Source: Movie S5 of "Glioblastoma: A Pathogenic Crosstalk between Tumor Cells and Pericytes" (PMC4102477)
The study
The authors put human glioblastoma cells together with pericytes, the contractile cells that surround brain capillaries, in mouse xenografts, brain slices and culture, and film how the two cell types behave.

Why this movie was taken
It is part of the culture work. Isolated mouse brain pericytes are grown on a thin, deformable silicone sheet coated with human laminin, and human U87 glioblastoma cells are added. Compressive force on the sheet shows as wrinkles. Grey is transmitted light (DIC), showing cells and wrinkles. Green is GFP-actin (EGFP fused to human beta-actin), carried by transfected U87 cells; no separate colour is described for the pericytes. No Cdc42 inhibition is mentioned for this movie. Single panel, confocal, 7 min between images, about 2 h 30 min in all, played at 2 frames per second. No clock or scale bar is visible in the first and last frames. Coloured arrows were added by the authors and are not part of the sample.

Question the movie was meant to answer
How do the GFP-actin-labelled tumour cells and the wrinkles in the sheet behave over time, and is there any relation between them in place or timing?

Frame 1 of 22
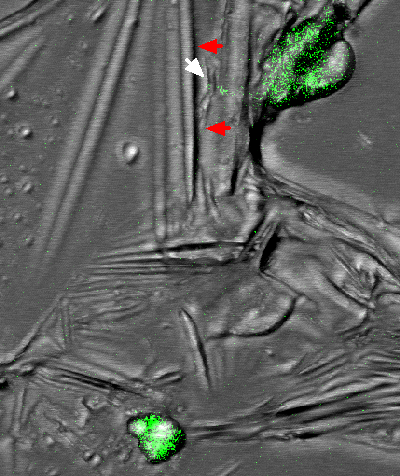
Brain pericytes grip the laminin-coated sheet through adhesions, probably integrin-based, and pull on it with actomyosin. Where the pull compresses the silicone enough, it buckles into wrinkles lying roughly across the axis of compression. Wrinkles that deepen or lengthen would therefore report rising force, and fading ones relaxation. In capillaries this contractility helps set vessel diameter; the experiment asks whether contact with a glioblastoma cell changes it.

The sheet is already under load: long parallel wrinkles run beside the larger tumour cell, and shorter sets fan out at other angles around the spread, unlabelled cells, so several sources of traction are probably pulling in different directions. These cells are presumably pericytes, though untransfected U87 cells would also lack GFP.

Two U87 cells carry GFP-actin. One is compact and rounded, with no clear labelled extension. The larger one has a bulky body and sends a thin, faint, broken line of GFP-actin over the neighbouring unlabelled material, its tip (white arrow) close to one long wrinkle (red arrows) and pointing roughly across it. The extension and the wrinkle are thus already close together, but one frame cannot show which came first, or whether the pericyte or the tumour cell makes the force. GFP-actin marks total actin, so its brightness does not measure contraction.

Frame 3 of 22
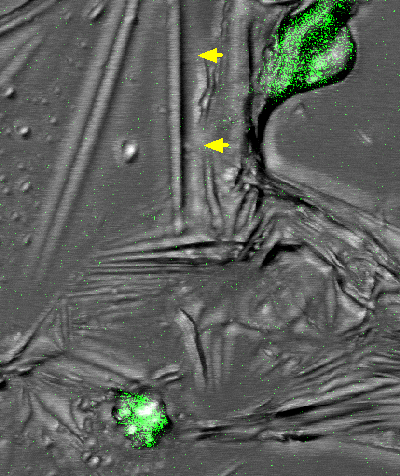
The tumour cell withdraws its extension, and the nearby load on the sheet shifts rather than being lost. At the first 7-minute step the GFP-actin signal lies nearer the cell body and the strand, off its original line, and then it is reduced to scattered specks. The body stays bright, so bleaching is unlikely, though a thin process could also leave the focal plane.

One main ridge now stands where neighbouring wrinkles ran. It lies about a fifth of a rounded-cell width farther from the tumour cell than the marked wrinkle did, leaving smoother silicone at the yellow arrows, but it is still nearly as deep. Contraction has probably moved, not stopped, in either the tumour cell or the pericyte. The sampling cannot say which change leads.

The distant oblique ridge holds, so the sheet has not relaxed overall. Among the unlabelled cells a curved fold flattens and short wrinkles appear, so some force remodelling happens without a visible GFP-actin process. The rounded tumour cell travels nearly half its own width with no clear extension, and the deep diagonal fold beside its path loses most of its depth. That cell may have been helping to hold this fold, or the relaxing sheet may have carried it.

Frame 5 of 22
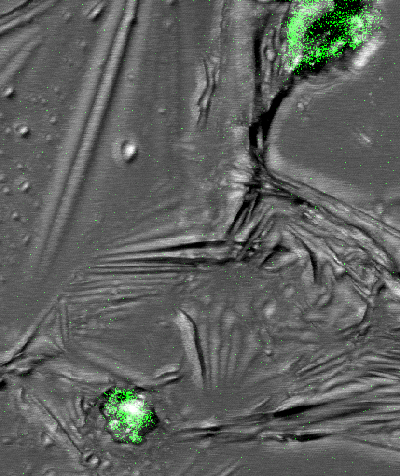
The sheet beside the larger U87 cell now unloads almost completely. The remaining long ridge collapses to a faint line within one 7-minute step and is barely detectable by the next. The GFP-actin process had already broken into specks while that ridge was still deep, so its withdrawal began before the final unloading. That order fits the tumour process helping to sustain the load, either by pulling itself or by keeping a pericyte contracted, but does not prove it.

Midway through the interval a small, isolated GFP-actin cluster (white arrow) lies back near the site of first contact, away from the earlier specks, yet the silicone there is already smooth; it is then lost too. It may be the end of a brief new process or a piece left behind. Either way, a little tumour actin at the contact is not enough to hold the ridge.

The tumour cell body draws back mostly after the ridge has collapsed, its lower edge becoming irregular, so body retraction probably did not trigger the release.

Relaxation stays local: the neighbouring oblique fold and the transverse wrinkles persist. Fine parallel wrinkles even become clearer in the unlabelled region farther away, so traction there is probably rising or being redistributed, with no GFP-actin process visible.

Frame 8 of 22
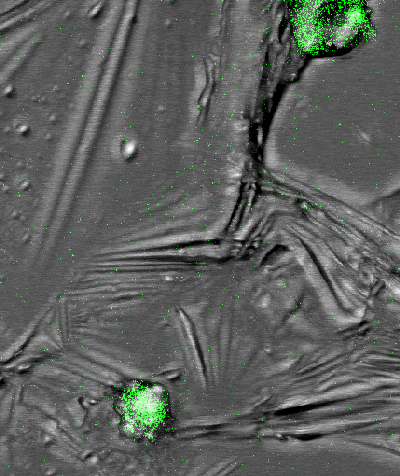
The sheet beside the larger U87 cell stays unloaded while force is redistributed elsewhere. No marked ridge re-forms and no GFP-actin process regrows over these 21 minutes, so this is more than a brief relaxation. The tumour cell keeps rounding up: its body draws back further and its ragged lower edge becomes smooth, probably as peripheral adhesions release and cortical actomyosin tightens. An unlabelled strand still joins it to the neighbouring material.

Within the unlabelled spread cells, a short curved fold lengthens into a deep oblique wrinkle, mostly by the second step, then holds, while the fine parallel wrinkles nearby fade. Traction has probably concentrated along a new axis there, with no GFP-actin process beside it, so pericytes or untransfected tumour cells can load the sheet.

The rounded U87 cell creeps toward the central wrinkles. Folds leading to it sharpen early, whereas the diagonal fold behind it flattens to a thin, broken line only in the last step. It may be pulling or merely being carried by the moving sheet.

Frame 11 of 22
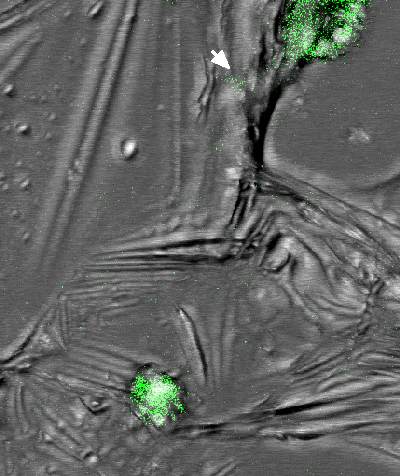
The larger U87 cell extends actin again, and the sheet beyond it is briefly loaded again. At the first 7-minute step, sparse GFP-actin enters the strand joining the cell to its neighbour, as a faint wrinkle appears in the silicone that had smoothed. By the second step the labelled base is clearer, with scattered specks beyond it, and the wrinkle is long and distinct along the line of the earlier ridge. By the third, a small GFP-actin cluster (white arrow) lies past the strand, but that wrinkle has nearly gone and a short dark fold has formed closer to the tumour cell.

Actin and wrinkle return within one sampling step, so neither clearly leads. The wrinkle lies almost a rounded-cell width from the nearest GFP-actin, so any pull must be passed on through the sheet or an unlabelled cell. The early weakening means GFP-actin presence and load do not simply scale; load may instead be moving toward the contact. The tumour process may pull directly or briefly prompt a pericyte to contract.

Elsewhere, the deep oblique wrinkle among unlabelled cells breaks into shorter curved folds, probably as traction there redistributes. The rounded U87 cell nears the central wrinkle, which barely changes, so its approach adds no obvious load there.

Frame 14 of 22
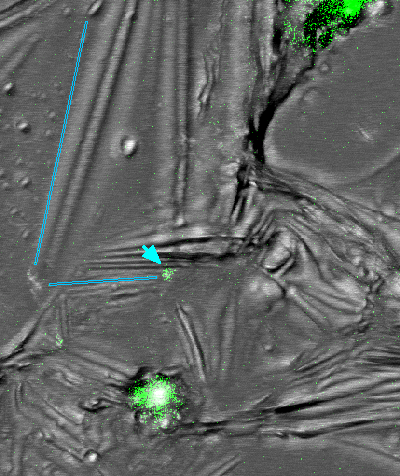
The larger U87 cell makes its brightest contact since the first retraction, and load gathers beside that contact while leaving the sheet farther out. At the first 7-minute step, GFP-actin forms a compact cluster beside the strand (white arrow), dark folds sharpen there (red arrows), and the last trace of the long ridge farther out disappears. By the next, the cluster is gone, the silicone beside the strand has largely smoothed (yellow arrows) and a faint outer line is back. This ties the near folds to the contact in place and timing, but still does not show which cell pulls.

By the third step the tumour cell body has drawn back and the outer ridge is deep again without detectable GFP-actin along it. Near and outer folds thus alternate: the contact may redirect compression, with a pericyte taking up the load again when it is released, or the retracting body may shift load through the sheet.

Small GFP-actin bodies also appear away from both tumour cells. If the cyan-arrowed one is a single object, it runs alongside the oblique ridge, covering more than five rounded-cell widths in one step, then nearly three along the transverse wrinkles. That is probably too fast for crawling, so a shed tumour-cell fragment carried by the medium is more likely. A second labelled speck in the last frame also leaves room for several separate pieces. The transverse wrinkles barely change.

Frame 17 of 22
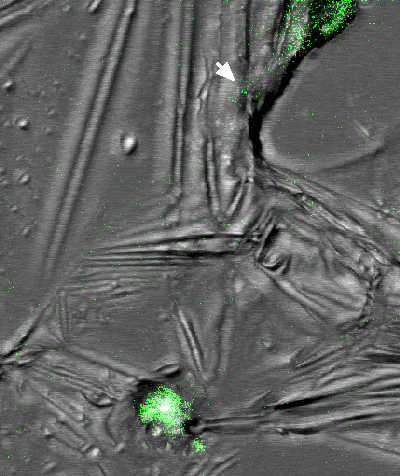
The sheet near the larger U87 cell reloads before GFP-actin returns to the contact. The long outer ridges keep deepening through all three steps, and the oblique ridge beyond them is deepest midway, while the strand carries no more label than it did during the quiet period. A fold beyond the strand is already faintly visible at the second step. Only at the third does the lengthened cell body reach back along the strand and a small GFP-actin cluster reappear (white arrow), as that fold becomes distinct and the outer ridges reach their deepest since the early collapse. Load therefore rises for at least two steps without visible tumour actin. A pericyte is the likely source, although the unlabelled strand, or a process too thin to see, could also pull; the tumour cell may even be extending toward a region already under tension.

The cyan-arrowed GFP-actin body crosses the sheet past the central oblique wrinkle, then is lost from view. That wrinkle barely changes, so a brief passage does not visibly alter load.

The rounded U87 cell moves slightly away from that wrinkle, reversing its earlier approach. Folds at its margin sharpen, and GFP-actin appears outside it, first as a streak along the neighbouring wrinkles, then as a compact cluster. This may be its own protrusion or the travelling fragment arriving; the cell is probably helping to load the sheet here.

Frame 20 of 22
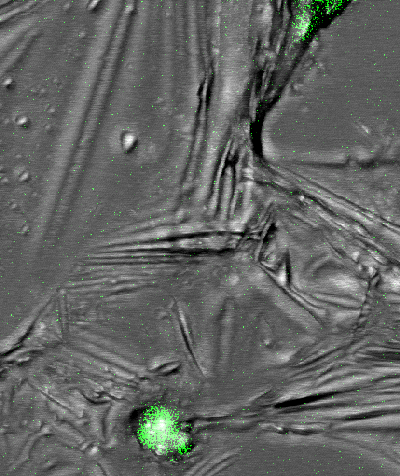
The larger U87 cell completes its strongest extension since the start of the movie, and the load moves in to the contact and out again. At the first 7-minute step, GFP-actin fills a broad process reaching its neighbour (white arrow) and dark folds lie at its tip (red arrows). In the same step the long outer ridges, deep until then, flatten almost completely and the oblique ridge beyond them becomes shallower. As at the previous bright contact, compression gathers close to the process while the sheet farther out unloads.

By the next step the process is gone and the silicone at its tip is smooth (yellow arrows). A long fold now runs between the contact and the former ridges, and it darkens where it crosses a small standing crease as the body keeps retreating. This is a new line of compression rather than the old ridges returning, so force is relocated as well as switched on and off.

The fan of short folds beyond the strand sharpens during the extension but outlasts it. An unlabelled cell, perhaps a pericyte, may hold that load, or an unseen process may remain.

The rounded U87 cell moves farther from the central wrinkle, and the outlying GFP-actin cluster becomes continuous with its body. That favours a protrusion the cell advanced into, though a captured fragment remains possible.

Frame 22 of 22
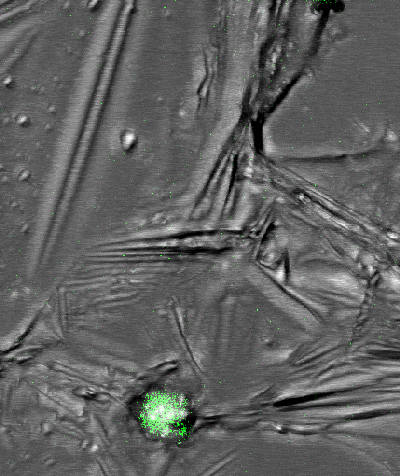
The larger U87 cell keeps withdrawing until only its edge remains in view, and load on the sheet moves again. At the first 7-minute step, the long fold nearest the strand flattens, leaving only the small crease that has stood there throughout and some faint parallel lines; by the second, those lines are gone too. Over the same two steps the oblique ridge, the farthest from the strand and shallow during the preceding contact and retraction, deepens to slightly more than at the start of the movie. No GFP-actin is visible along it, so retraction here goes with local unloading but not general relaxation.

The trailing strand thins and straightens, and the short folds beyond it lengthen and converge on its narrow neck. The strand is probably under tension and transmitting pull, which could explain why this fan outlasted the labelled process, though a pericyte could also be holding it.

The rounded U87 cell keeps the captured GFP-actin cluster as a small patch at its margin and moves back toward the central wrinkle, which becomes thinner as a diagonal fold nearby fades. Across the movie, tumour extensions go with folds close to the contact, but outer and distant wrinkles also change without them, and which cell pulls remains unresolved.

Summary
Adherent cells, presumably mostly pericytes, hold the laminin-coated sheet under actomyosin tension, so wrinkles report local compression. At 0 min the larger U87 cell's thin GFP-actin extension nearly reaches a set of long ridges. The extension fragments by 14 min while a ridge still stands nearly full depth, and the ridges collapse by 21–28 min. The cell rounds up and the sheet stays smooth until about 49 min.

GFP-actin and a long wrinkle reappear together at 56–63 min, but the wrinkle has nearly gone by 70 min. Bright contacts follow at 77 min and, most strongly, at 119 min. At both, short folds sharpen beside the contact while the long outer ridges are flat, and the silicone at the contact then smooths. Between them, at 91–112 min, the outer ridges deepen steadily, mostly before GFP-actin returns to the strand. By 147 min the tumour cell has nearly left view, the adjacent parallel ridges are gone and the outermost oblique ridge has deepened again.

Force away from this contact also remodels, notably among unlabelled cells at 28–70 min. The rounded U87 cell shifts back and forth beside lasting wrinkles.

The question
The movie answers partly, and the answer depends on which folds are followed. Folds close to the contact go with the extension: they sharpen in frames 12 and 18, when the GFP-actin is brightest, and the silicone at the contact smooths one step later, although the fan beyond the strand persists after frame 18. The longer outer ridges do not follow it. They are deep with little or no labelled contact in frames 14–16, and nearly flat at the two brightest late contacts. One reading is that a contact draws compression toward itself and the surrounding contraction resumes on release.

Order is also mixed. In frames 1–5 withdrawal starts before the ridges collapse; in frames 9–10 actin and wrinkle return within one 7-minute step; in frames 14–17 load rises before visible actin. The extension may pull directly, stimulate a pericyte or respond to its pull. In a companion movie, pericytes without tumour cells also make wrinkles that move, pivot and fade, so wrinkle changes alone cannot be credited to the tumour cell. A later review reports that adding glioblastoma cells makes pericytes form new wrinkles and destabilises existing ones [PMC10177553]. Unlabelled pericytes leave the cause here unresolved.

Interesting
1. The tumour–neighbour strand outlasts most labelled processes, and by 147 min short folds converge on its narrow neck. It may be a tension-bearing tether that carries force between cells, which could also explain loading without labelled actin at 91–105 min. The geometry is clear, the tension moderately likely. Cutting it by laser should make the folds relax within seconds, and labelling each cell type would show who owns it.

2. Small GFP-actin bodies appear away from both tumour cells at 77–112 min, one apparently following wrinkles without changing them. They could be shed fragments, probably carried since one step spans more than five rounded-cell widths, or parts of thin, unseen processes. I am unsure even that it is one object. Membrane-labelled tumour cells imaged every few seconds in three dimensions would decide.

3. Near folds and outer ridges alternate around the two bright late contacts. This could reflect a tumour process taking over load at its adhesion, or a pericyte relaxing in one region as it contracts in another. With only two clear episodes the pattern is suggestive, the mechanism speculative. Calcium and myosin reporters in labelled pericytes, with myosin blocked in one cell type at a time, would separate these.

